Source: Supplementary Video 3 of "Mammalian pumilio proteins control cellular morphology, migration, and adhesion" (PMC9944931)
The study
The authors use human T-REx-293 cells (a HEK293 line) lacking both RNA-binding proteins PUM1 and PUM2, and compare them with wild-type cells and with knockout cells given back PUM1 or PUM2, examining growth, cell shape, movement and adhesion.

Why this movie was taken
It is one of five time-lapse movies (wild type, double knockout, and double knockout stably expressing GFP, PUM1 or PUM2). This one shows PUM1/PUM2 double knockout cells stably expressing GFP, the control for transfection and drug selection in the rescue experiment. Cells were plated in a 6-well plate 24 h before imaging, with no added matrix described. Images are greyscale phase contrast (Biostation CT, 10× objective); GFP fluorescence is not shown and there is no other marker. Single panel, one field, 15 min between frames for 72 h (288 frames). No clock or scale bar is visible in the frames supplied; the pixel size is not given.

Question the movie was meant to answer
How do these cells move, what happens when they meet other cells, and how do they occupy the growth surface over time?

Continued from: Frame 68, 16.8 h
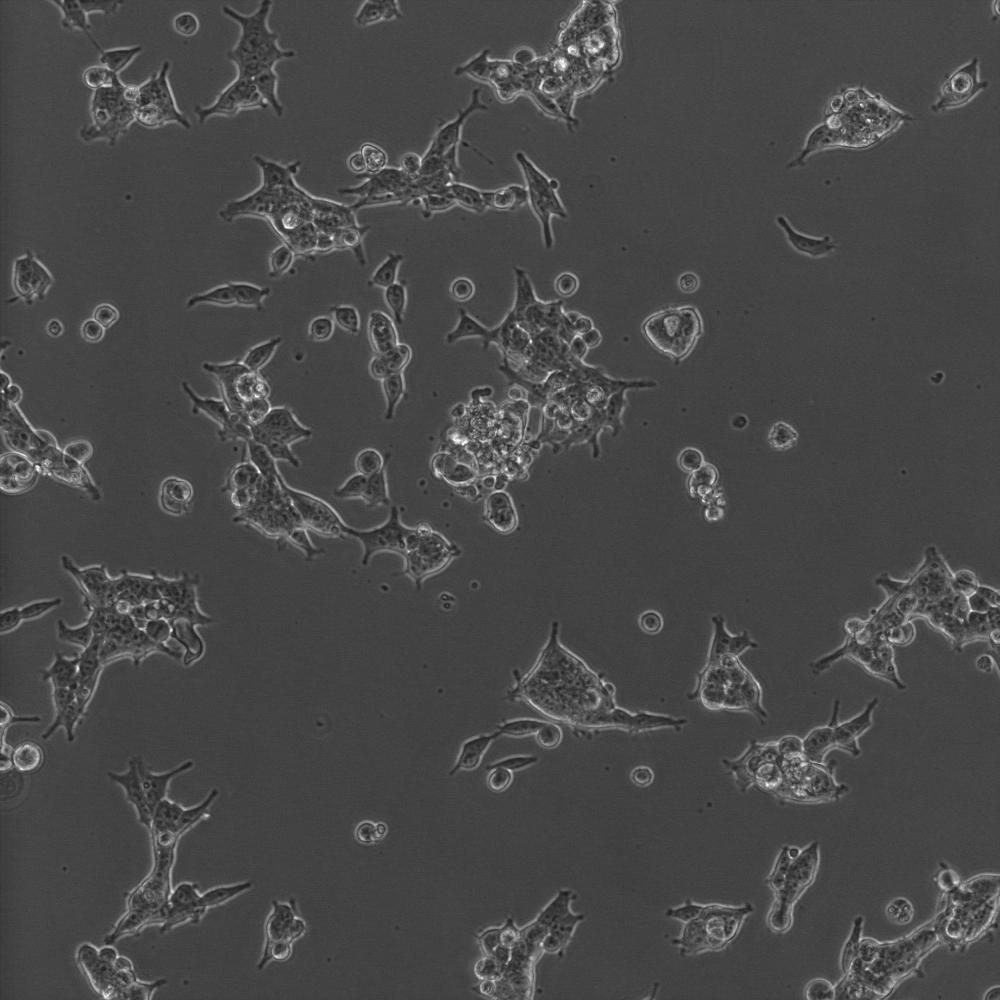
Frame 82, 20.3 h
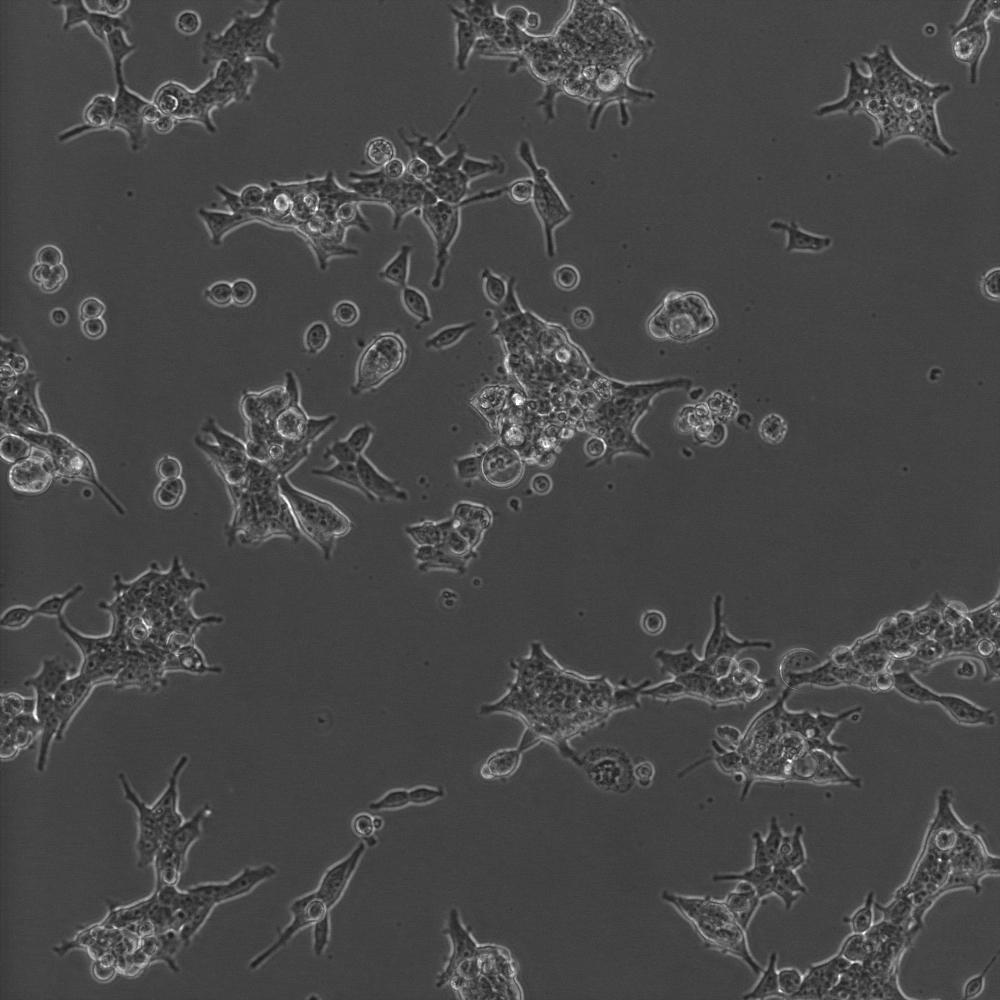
Merging and spreading now outpace separation, and neighbouring groups are becoming chains. Right of centre, the broad triangular group reaches the smaller clump beside it by about 19.1 h; by 20.3 h this bridge continues to the large right-hand group and touches the clump below. The two upper-left groups also broaden their thin link. Protrusions meeting between nearby groups, then held by cell–cell adhesion, would explain both.

The fragmented giant-cell mass is drawn against the star-shaped group by 18.1 h and stays attached. Some cells at its edge look flattened while many spheres remain, so my apoptosis reading probably fits only part of the mass. The large vacuolated cell that had broken from the star-shaped group rounds by about 19.1 h and is lobed by 20.3 h, perhaps a polyploid cell attempting multipolar division; blebbing remains possible. A pale, granular disc near the triangular group shifts too abruptly for crawling and is probably a drifting dead cell.

Tension still breaks links: the lower left-hand chain thins, then snaps between 19.8 and 20.3 h, its ends shortening within half an hour. The upper-right clump rounds by 18.1 h, then flattens into a star, again showing reversible adhesion.

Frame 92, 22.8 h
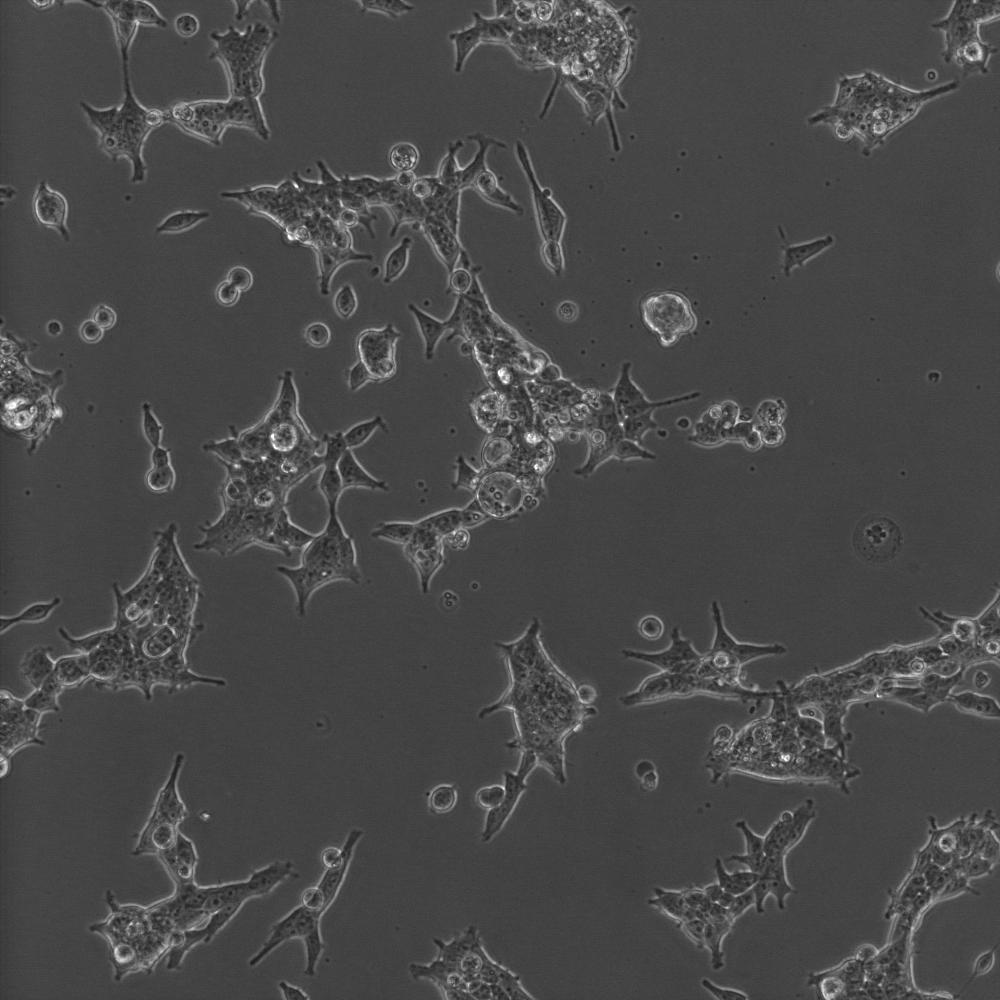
Contractile groups are consolidating around the giant-cell mass while overstretched links elsewhere fail. The small clump below joins that mass by about 21.6 h. By 22.8 h the upper chain reaches it too, meeting at a rounded cell, so three groups form one branched network. To the right, the triangular group holds its recent bridge until 22.3 h, then loses it by 22.8 h and draws in its own side, consistent with recoil after a stretched contact gives way.

In the left-hand group, an elongated edge cell spreads, moves outward and links to the neighbouring three-cell cluster, leaving a gap ringed by cells.

The large vacuolated cell opens into about four lobes by 20.8–21.1 h, then draws back into one compact, bright outline by 21.8 h, so no daughters separate. A floret of round cells near the left edge compacts into one smooth outline by 21.1 h, then grows pointed ends. Cell–cell adhesion may be tightening a cluster there, but furrows regressing after a failed division could look the same. The doublet near the bottom detaches from its chain by 22.1 h and apparently rounds up by 22.3 h.

The granular disc leaves by 20.8 h, supporting drift.

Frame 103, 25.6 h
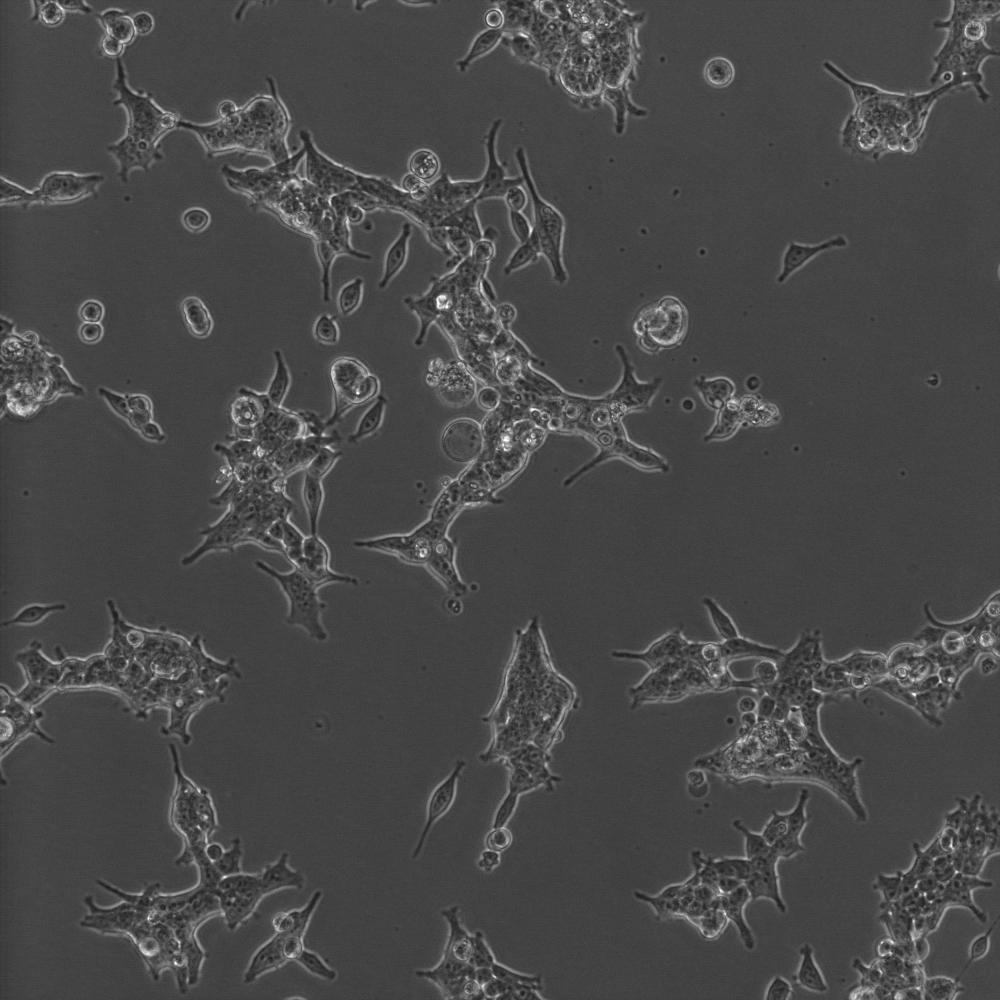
Contraction and spreading are tightening the network around the giant-cell mass into a cord while extending its reach. As the living cells draw into line, two large spheres, one granular and one smooth and pale, are displaced to the mass's left edge by 25.6 h. They are probably swollen, dying or dead cells losing their neighbours' grip, which supports death in only part of the mass.

The upper-left group broadens and meets the upper chain by 25.6 h, and the upper-right star's arm reaches the corner group. The lower arm of the giant-cell network appears to touch the left-hand group around 24.6–25.1 h but is free by 25.6 h, so contact alone does not secure attachment. Near the left edge, a tall triangular group abruptly pulls in its peak between 24.1 and 24.6 h, consistent with adhesion release under actomyosin tension.

A small floret of three lobes between groups becomes one outline by 24.1 h, lengthens by 24.6 h, then re-rounds by 25.6 h. It may be a tight cluster whose cell–cell adhesion outlasts its substrate attachment, or a division whose furrows regressed, as single cells here have done.

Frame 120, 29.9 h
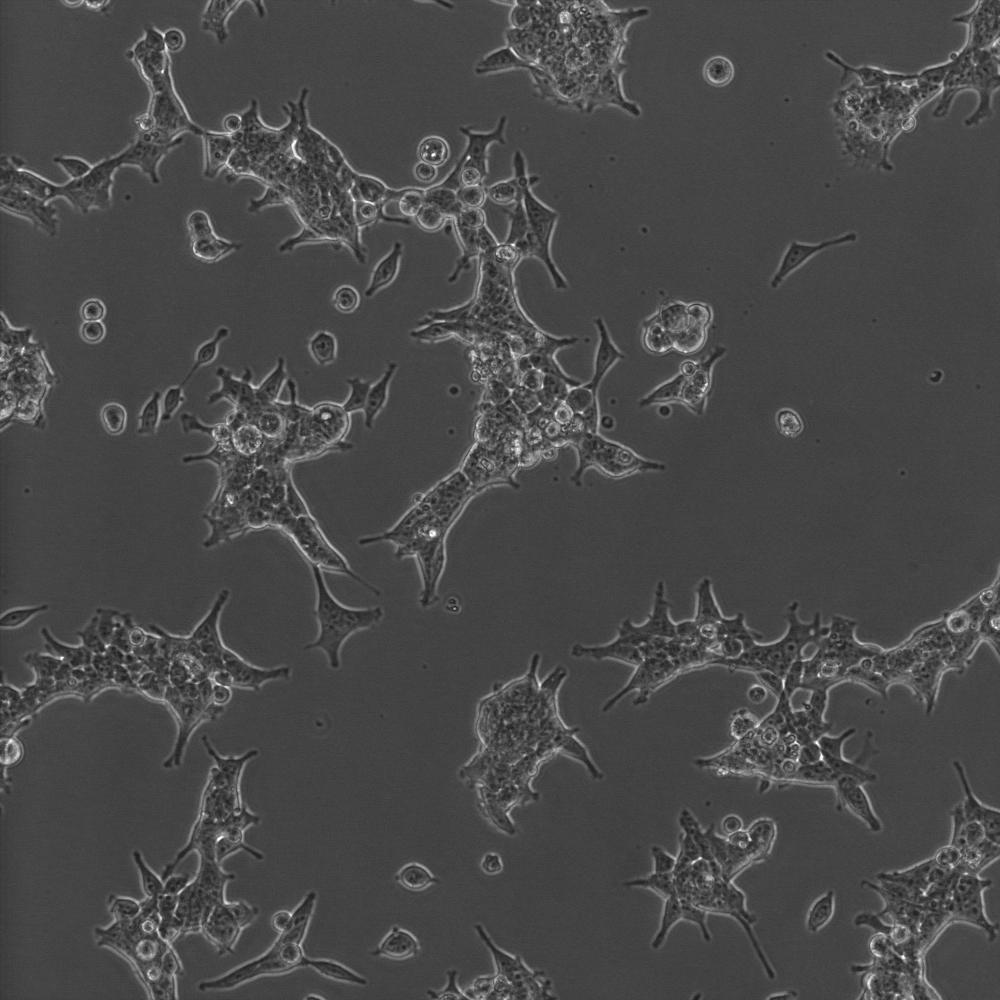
The network around the giant-cell mass is shedding its dead part while its living cells contract into a cord. The pale sphere on the mass's edge swells until about 27.1–27.6 h, fades to an outline with internal debris at 28.3 h, and is gone by 29.1 h. Water entry and rupture of a dying cell or large bleb best explain this. The granular sphere breaks down into a small cluster still held by its neighbours, strengthening the case for death in part of the mass.

Above, the bridge to the upper-left group changes from a flat sheet to a narrow row of rounded cells, yet holds. The cells there probably lost substrate grip under tension while their junctions survived. Farther left, the star-shaped group joins the edge chain by 29.9 h, and the left-hand group absorbs the pear-shaped clump.

Cohesion still varies: the three-cell cluster near the left edge disperses into single cells, and the two lower-left groups link briefly near 26.3 h, then part by 27.1 h.

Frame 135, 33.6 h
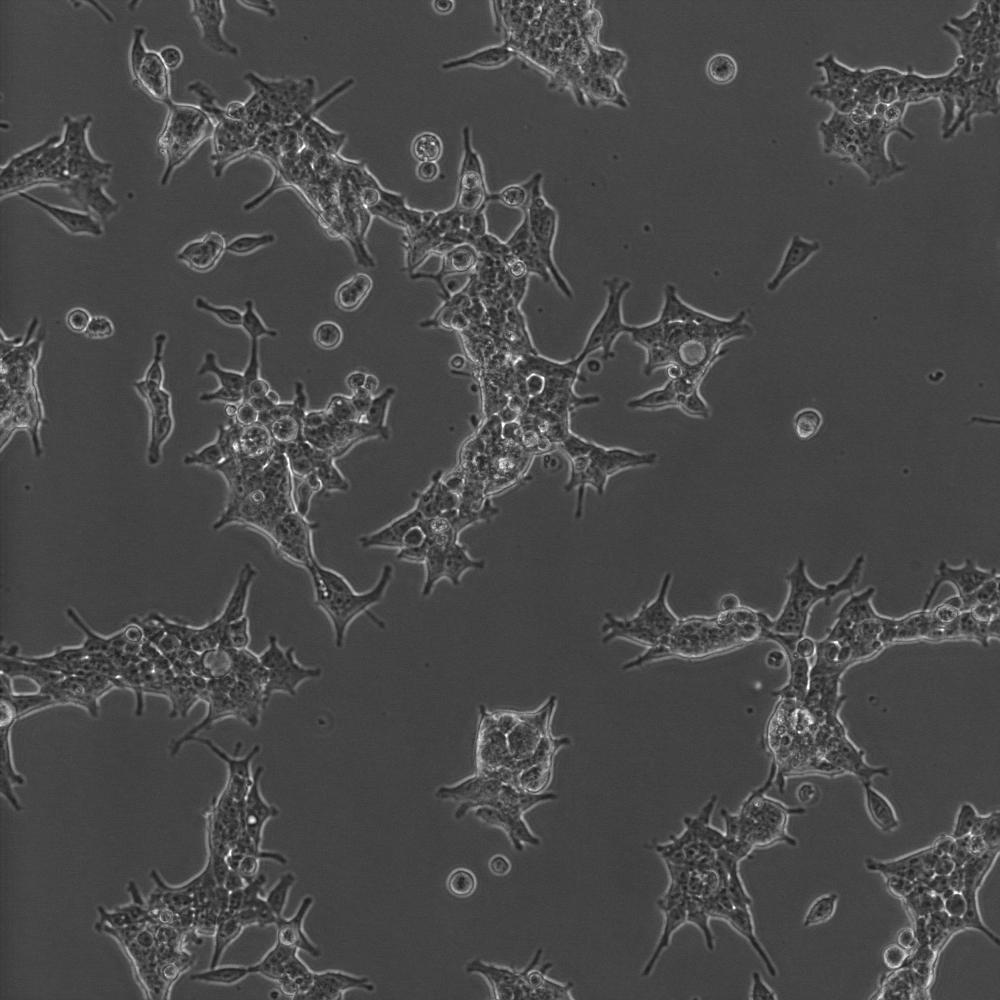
Rounded cells are regaining substrate attachment and restoring the network's reach, while tension still severs narrow links. The row of rounded cells bridging the upper-left group to the giant-cell network flattens again by about 31.6 h, so its junctions kept the cells together until they re-adhered. To the right, the formerly lobed, bright body spreads with its spindle-shaped neighbours into a flat star, which joins the network's side arm by 33.1–33.6 h.

Farther down, the right-hand group's triangular part draws in its left corner around 31 h, becoming a column, probably by actomyosin contraction as adhesions release. A round clump on the star below spreads and reaches this column by 33.6 h. Conversely, the upper-left tether to the edge chain is lost by 32.4 h.

Left of the network, a round cell and a spindle meet by about 30.4 h and stay attached. One of them rounds at about 32.6 h and cleaves in two at 33.1 h, and the resulting cells compact with their neighbour into one smooth outline by 33.4 h. Collision and division have thus built one small group together. A single cell beside them has been spherical since 30.6 h and is still undivided at 33.6 h.

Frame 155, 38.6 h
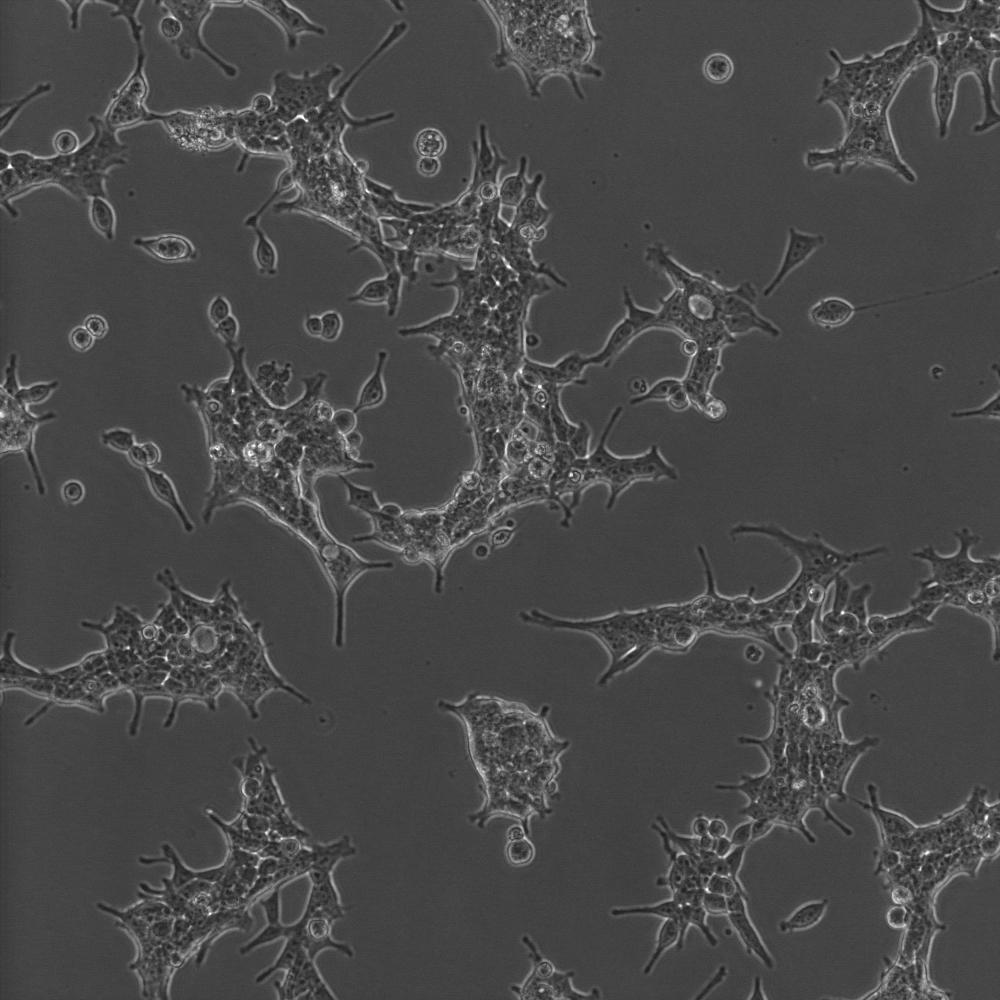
Loose cells are being recruited into groups, then flattening there, while free cells divide, not always completely. The small group left of the network, now apparently three cells, reaches it by 34.4 h and spreads into spiky, attached cells by 36.1 h. The single cell beside it, spherical for about 3.5 h, cleaves into three lobes at 34.1–34.4 h, draws back into one outline by 34.6–36.9 h, and is a lobed pair by 37.9 h. A three-way mitosis with at least partial furrow regression fits best. Farther right, a free round cell divides in two at 37.4 h, whereas another round cell only looks lobed because a shrunken neighbour sticks to it.

Near the bottom, the smooth clump and the flat cells beneath it become one continuous sheet by about 36 h, as cell–cell junctions probably extend.

One cell shows real migration. It enters from the right by about 35.4 h and advances at roughly 1.4 rounded-cell diameters per hour, its long, thin trailing process plain by 38.6 h; the rear probably releases its adhesions more slowly than the front advances.

At the upper-left group's edge, cells break into tiny spheres between 36.9 and 37.9 h; a similar cluster appears on the left-hand group by 38.6 h. Apoptotic blebbing fits best, though unproven. The network's lower arm appears to meet the left-hand group near 36–37 h, then loosens again.

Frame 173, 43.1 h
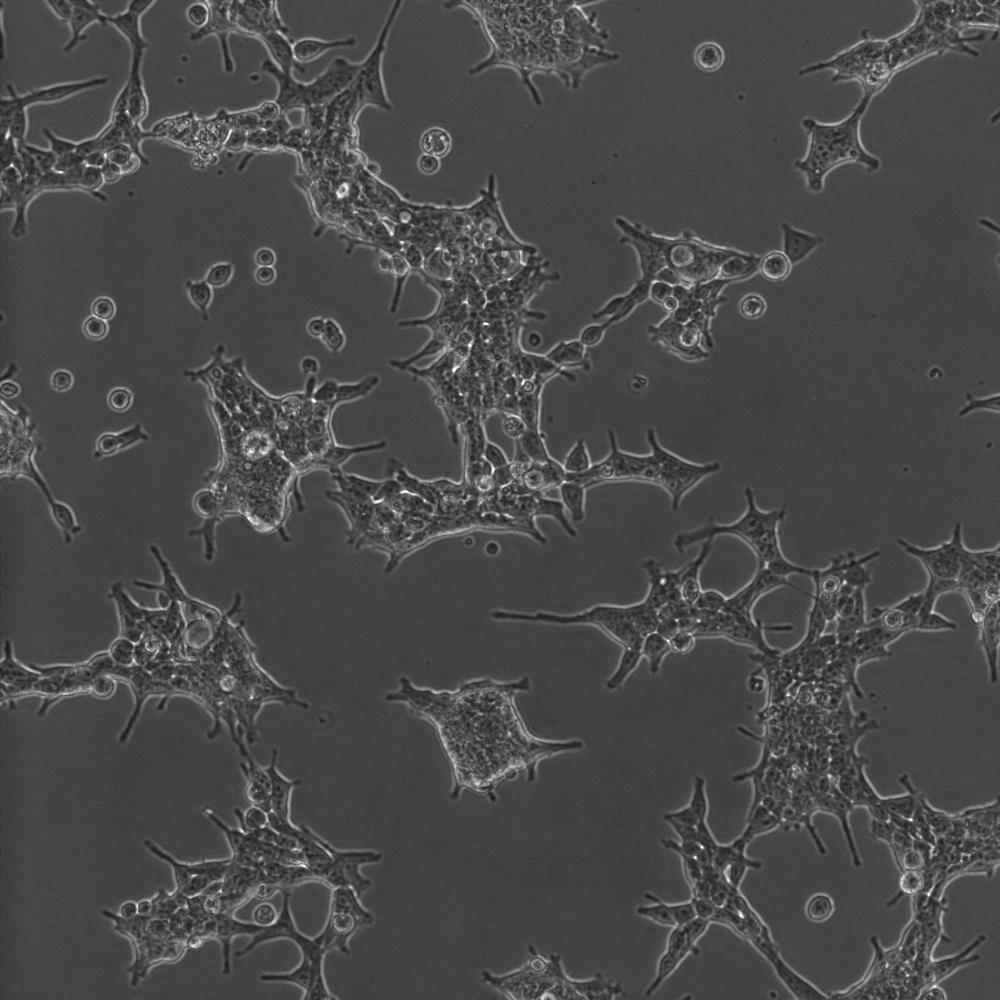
Brief bridges between groups still fail under tension, while free cells continue to divide. The left-hand group's long tail meets the network's lower arm around 39.4–40.1 h, then lets go. By 40.9 h it has recoiled into a bulging knob, probably pulled in by actomyosin. The lower arm then flattens into a broader sheet. The two lower-left groups instead join by about 40.9 h and stay linked.

A cell hanging below the upper-left group detaches by 39.4 h and alternates between round and spindle shapes until 41.4 h, so some of its rounding is reversible. It then stays spherical from about 41.6 h and cleaves into an equal doublet at 43.1 h. Its final rounding lasts only about 1.5 h, shorter than that of the cells that cleaved in three.

The migrating cell reaches the star-shaped group by about 40.1 h and is round from 40.6 h through 43.1 h without dividing. Contact may have halted its polarised crawling, but mitotic entry at the same moment cannot be excluded. A second round cell beside it at 43.1 h has unclear parentage. The upper-right group thins until a star-shaped cell hangs by a narrow tether.

